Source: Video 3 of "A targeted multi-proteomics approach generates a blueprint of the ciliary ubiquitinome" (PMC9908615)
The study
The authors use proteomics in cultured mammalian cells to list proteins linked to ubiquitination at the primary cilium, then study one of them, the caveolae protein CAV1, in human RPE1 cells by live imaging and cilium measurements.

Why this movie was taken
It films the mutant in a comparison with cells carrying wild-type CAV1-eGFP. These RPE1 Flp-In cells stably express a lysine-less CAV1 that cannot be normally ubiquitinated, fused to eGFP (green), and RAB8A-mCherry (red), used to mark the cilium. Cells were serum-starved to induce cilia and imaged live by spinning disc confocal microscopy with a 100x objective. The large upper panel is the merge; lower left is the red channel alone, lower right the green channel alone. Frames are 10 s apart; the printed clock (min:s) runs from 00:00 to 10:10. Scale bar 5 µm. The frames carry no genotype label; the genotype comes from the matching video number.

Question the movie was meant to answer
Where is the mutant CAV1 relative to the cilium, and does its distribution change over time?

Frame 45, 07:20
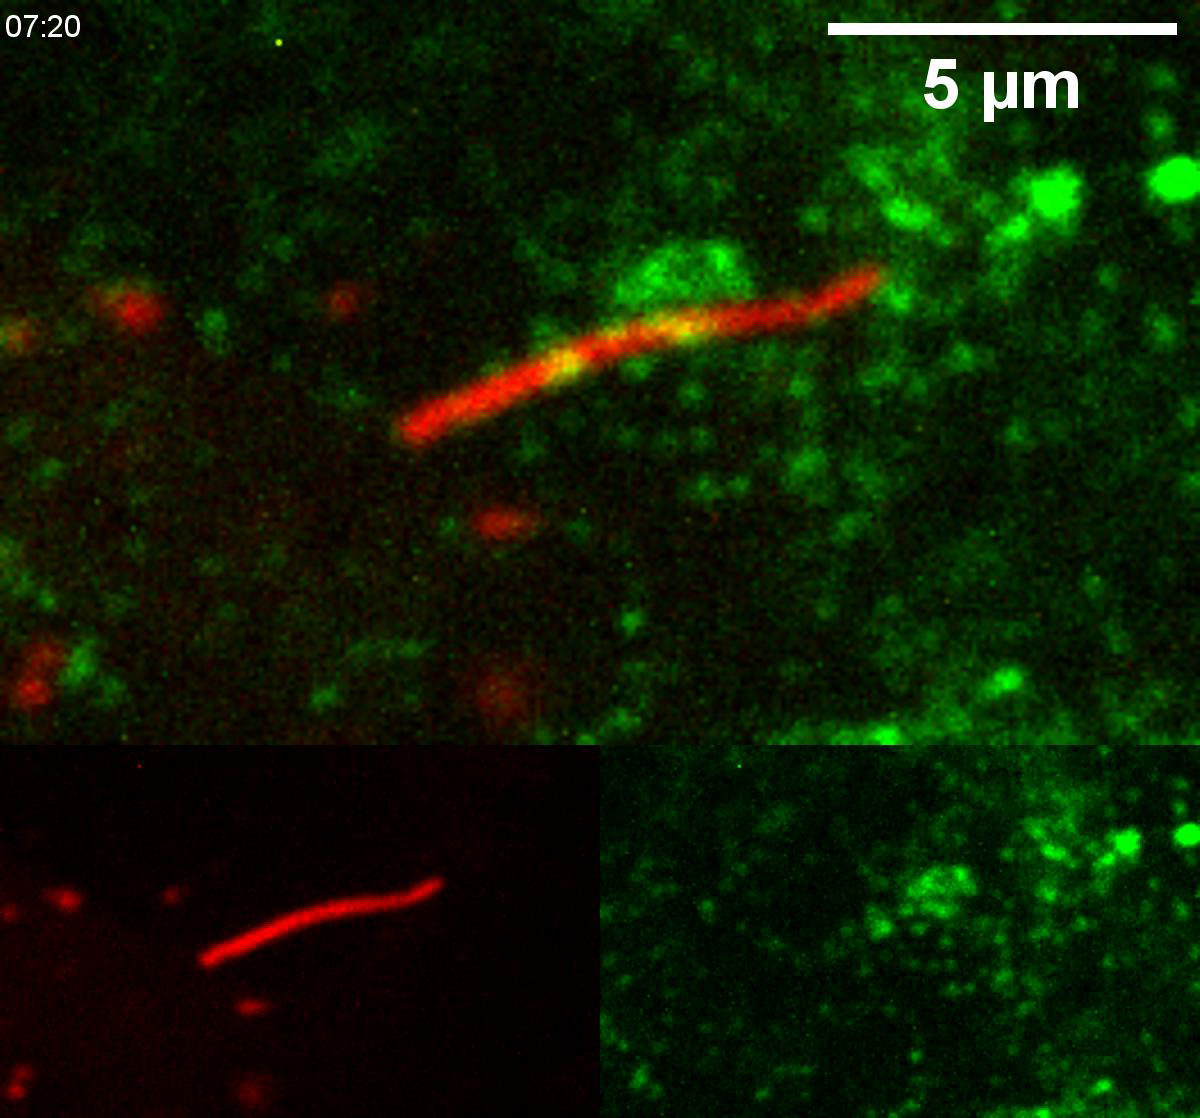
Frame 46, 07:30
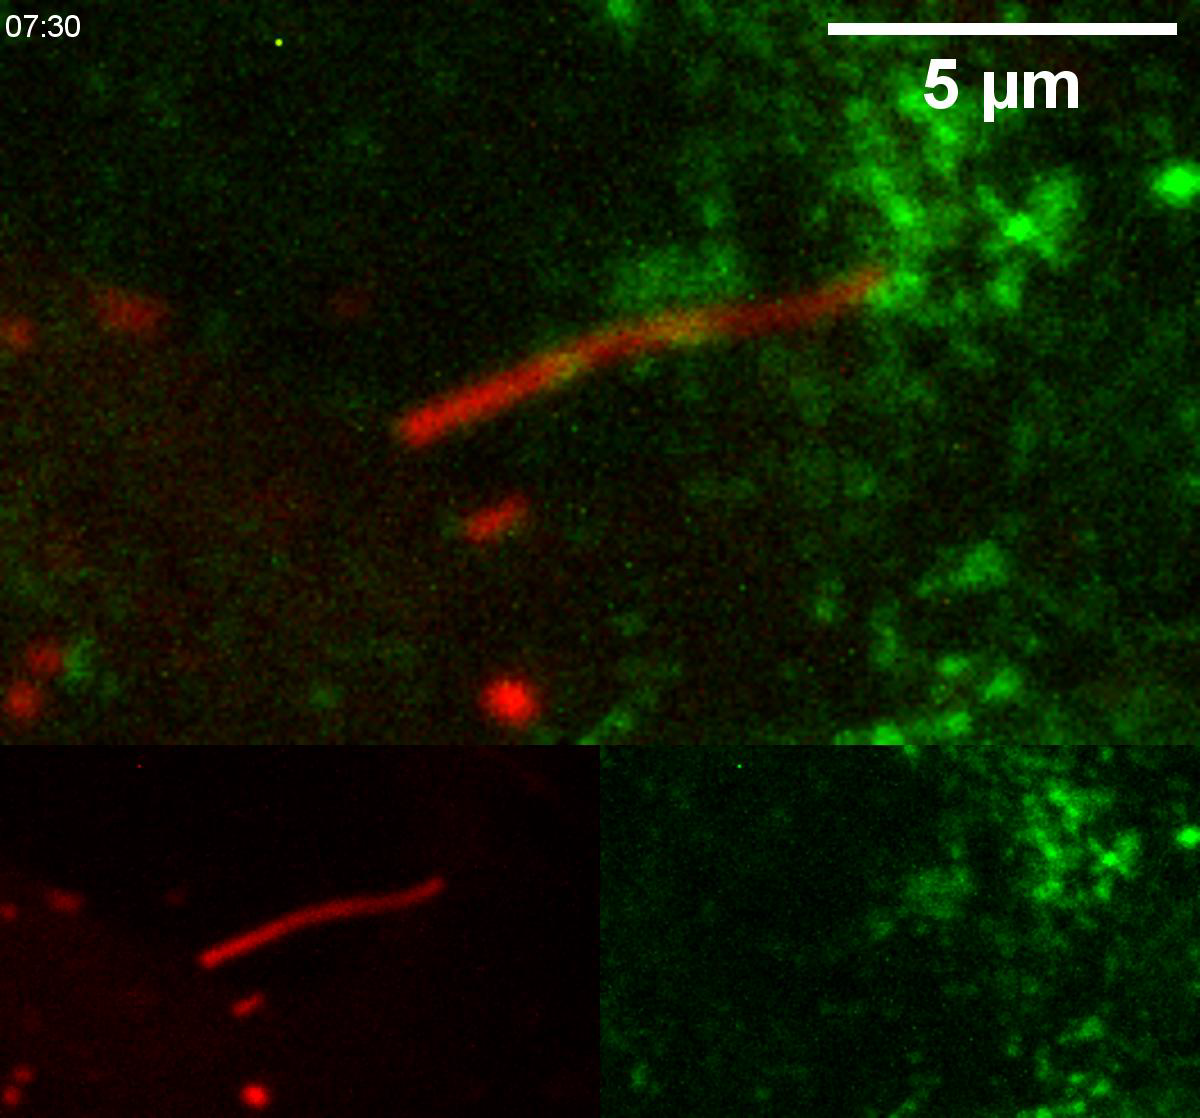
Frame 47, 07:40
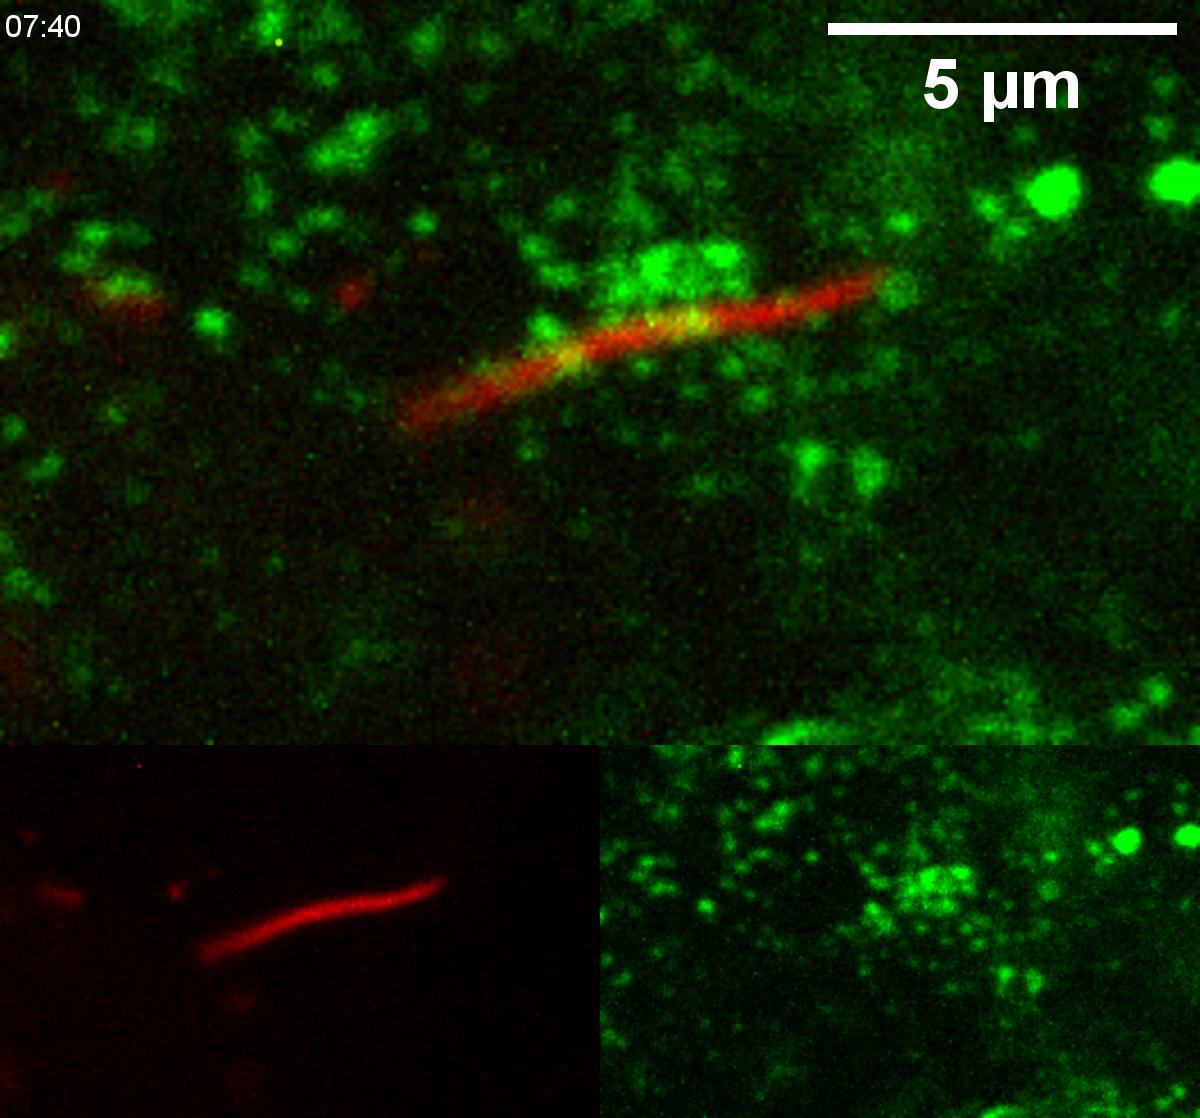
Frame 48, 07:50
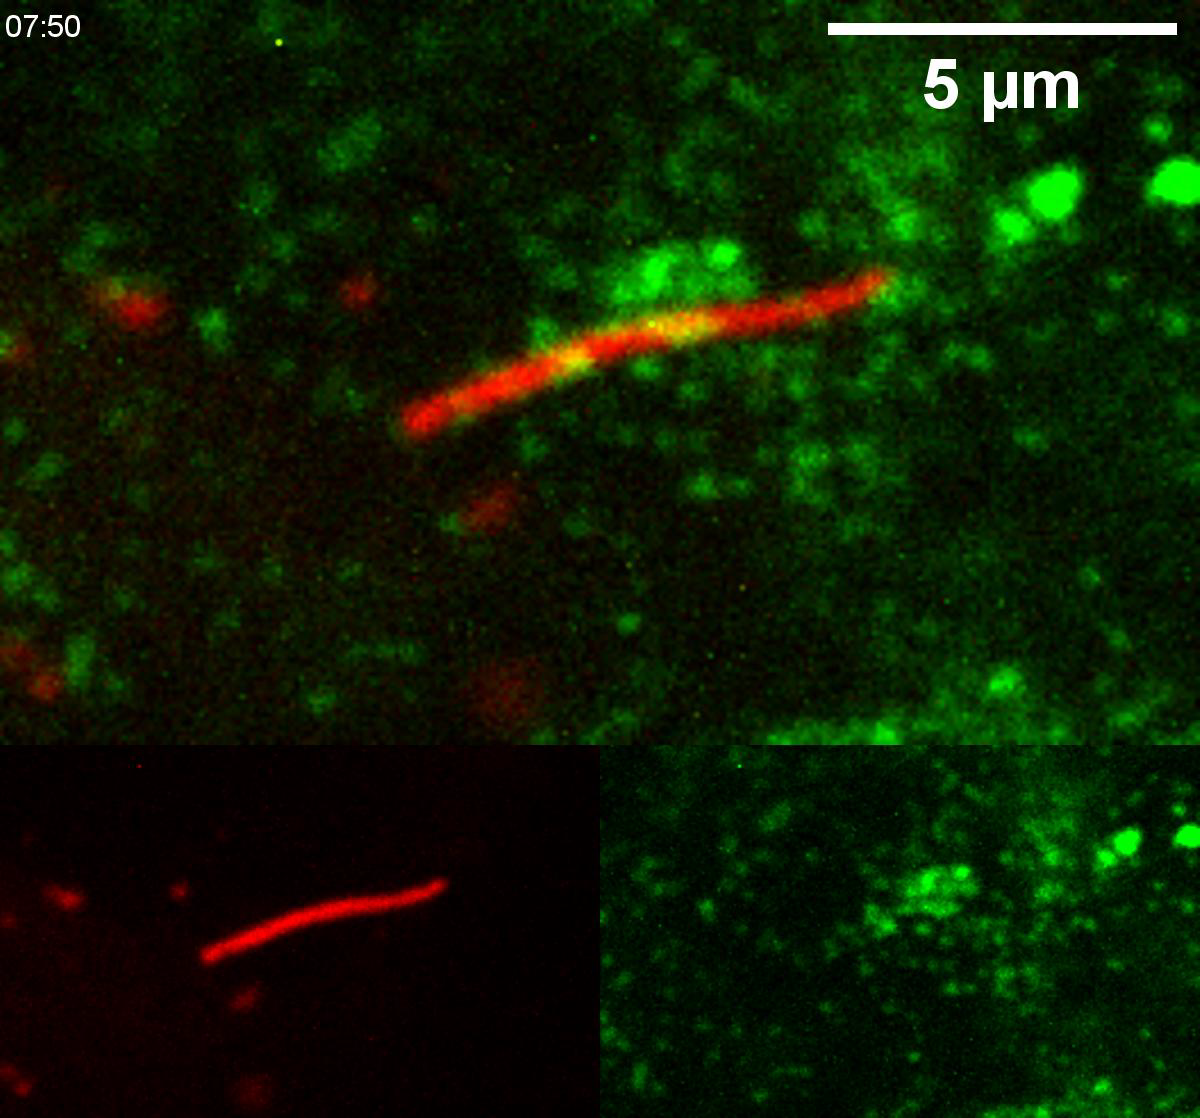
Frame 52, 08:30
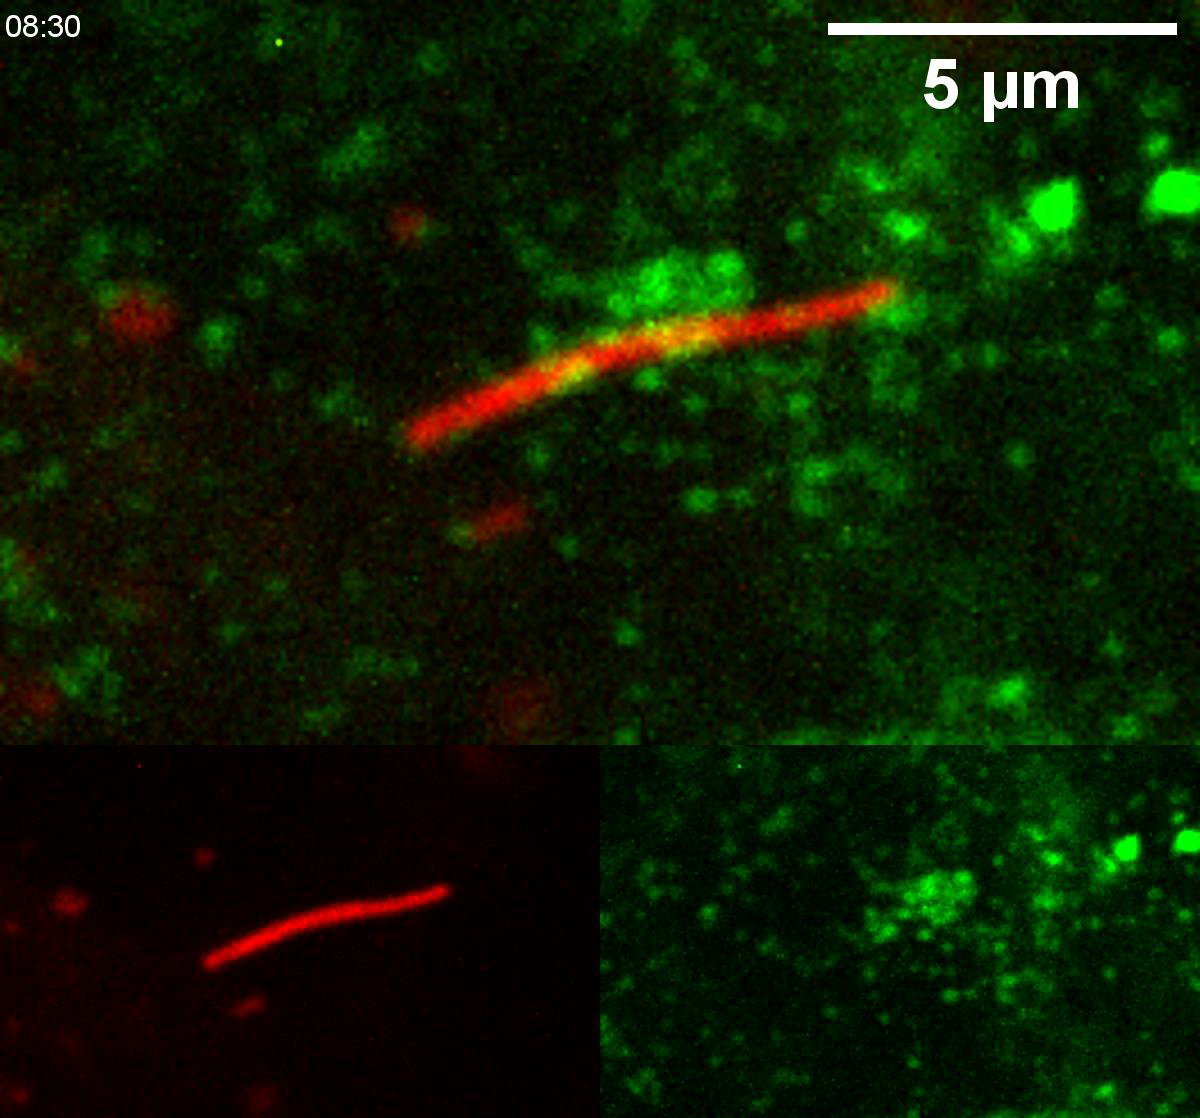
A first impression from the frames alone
The cilium loses about 0.4 µm of one end in a single 10 s step and does not regain it. Seen: visible RAB8A length falls from about 7.65 to 7.25 µm between 06:50 and 07:00, while the opposite end and mid-shaft hold position. At 06:40-06:50 the terminal piece is still well filled with RAB8A, and at 06:50 it looks slightly flattened against the line of the shaft. By 07:10 the shaft ends bluntly further back. Focus swings in both directions at 07:30 and 07:40 do not bring the piece back, and only about 0.1 µm returns later. Known: primary cilia can release vesicles of about this size (PMC9438925), whereas steady axoneme disassembly would usually be gradual. Inference: tip scission, or sudden collapse of a membrane-only tip, fits better than slow resorption. No detached RAB8A fragment is seen, the end is not proven to be the tip, and the step came about 30 s before a focus disturbance.

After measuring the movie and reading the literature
Cilium abruptly shortens by one end in view
In one of three filmed cilia, about 0.37 µm of one end vanished from view within 10 seconds and mostly stayed gone, which could be the tip being pinched off, but a tip that bent out of the thin focal plane has not been ruled out.

First, what is missing. One plane and one membrane marker cannot show whether the cilium physically lost its end, and a model in which the last micrometre bends about 36° and goes partly out of focus fits the new profile as well as a cut does. No detached piece was identified. The claim kept is narrow: in 1 of 3 filmed cilia, one event, about 0.37 µm of one end left view within 10 s.

That observation is solid. Two segmentations agree, at all thresholds tried, and the step is about eleven times ordinary scatter. Only the end near the bright CAV1 bodies moves. The cilium had appeared to grow by about 0.2 µm beforehand, its end swung slightly just before the step, and about 0.1 µm of apparent length returned later. General focus did not change at the step.

Scission remains the leading explanation, at about even odds. The distal signal falls by 63-85% of what the piece should have carried, and the remaining shaft does not brighten, which disfavours folding back and, less strongly, collapse into the shaft. The focus swing half a minute later is the only depth test available, and it is mixed. When the plane moves one way, at frame 46, the end brightens relative to the shaft and reads about 0.1 µm longer, as bending would predict; yet it reaches less far than the tilt models mostly require and is no further out than two frames later. The fragment search would have found a blob of about a sixth of the shaft's brightness near the end, but a freed vesicle could have left the section within one interval (inference).

The end is probably the tip, being thinner and opposite the RAB8A vesicles, but a CAV1 patch lies beside it. Cause and any role of CAV1 are untested. The two wild-type movies show no such step, though synthetic cuts of that size are recovered there in 12 of 12 trials; one mutant cilium says nothing about genotype.

The paper uses the movie for CAV1 lumps and reports longer mutant cilia in fixed cells; I found no mention of shortening there or in the supplement text. Tip excision itself is established, filmed most similarly in glioma cells (PMC6219037), and in resting kidney cells (PMC12324684). What may be added is one possible example at 10 s resolution in a lysine-less CAV1 cell. Fast z-stacks with axoneme and basal markers, counted in both genotypes, would decide.

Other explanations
1. Last 0.8-1.0 µm bends about 36-39° out of the focal plane, about 30%. For: equal profile fit for axial FWHM 0.6-1.0 µm; end brightens at frame 46 and dims at 47; kinked, mobile end. Against: the extension at frame 46 is smaller than most tilt models predict and not beyond the position in frames 48-49; a bend would have to appear in one frame and last over 3 min. Without defocus, foreshortening alone fits worse (rms 357-892).
2. Collapse of a membrane-only tip into the shaft, about 15%. For: fast, no fragment needed. Against: no density rise near the end and a net drop of 2-3 SD; spread along the whole cilium the gain would be only about 4%, and RAB8A can exchange with cytosol.
3. Fast axoneme shortening, about 3%: at least 2.2 µm/min for one step, against about 0.02 µm/min for gradual loss in PMC6699714.
4. Whole-cilium slide, stage or display artefact, about 2%: left end fixed, green focus metrics flat, no repeated frames.
Photodamage as a trigger cannot be excluded.

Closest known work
Nearest: PMC6219037 (opened): live ARL13B-GFP glioma cilia pinch off tips, from cilium-diameter size up to 1-5 µm, pieces drift away; cites excision in hTERT-RPE and other lines. Same kind of event; there released pieces were seen, here none.
PMC12324684 (opened): serum-starved IMCD3 cilia release pieces below or above 500 nm; under 15.5% of control cilia in 6 h, 4-min frames. Same resting state.
PMC11724091 (opened): CDC42/actin ectocytosis of about 0.5 µm foci in MEFs; tip bulges in RPE1 BBS knock-outs, fewer in wild type.
PMC8789910 (opened): induced PIP2 fission shortens cilia.
PMC6699714 (opened): whole-cilium shedding; discusses apical abscission.
PMC9438925 (opened): review, ectosomes 350-500 nm.
PMC6362014 (opened): CAV1 loss lengthens cilia via RhoA; no tip shedding in the passages read.
Left as new: only a possible example at 10 s resolution in a lysine-less CAV1 cell.

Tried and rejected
My earlier claim that profile shape and fluorescence loss exclude tilt was withdrawn: a tilt-plus-defocus model fits equally well. My claim that the focus swings show nothing was narrowed: frame 46 shows a small apparent extension and a brighter end. Fold-back along the shaft was not supported: density at 6.6-7.1 µm unchanged (3946 before; 4153, 3822, 3962 after). Constriction before the step: none resolved. First length trace failed and was discarded. A check opened an unrelated article and was not used.

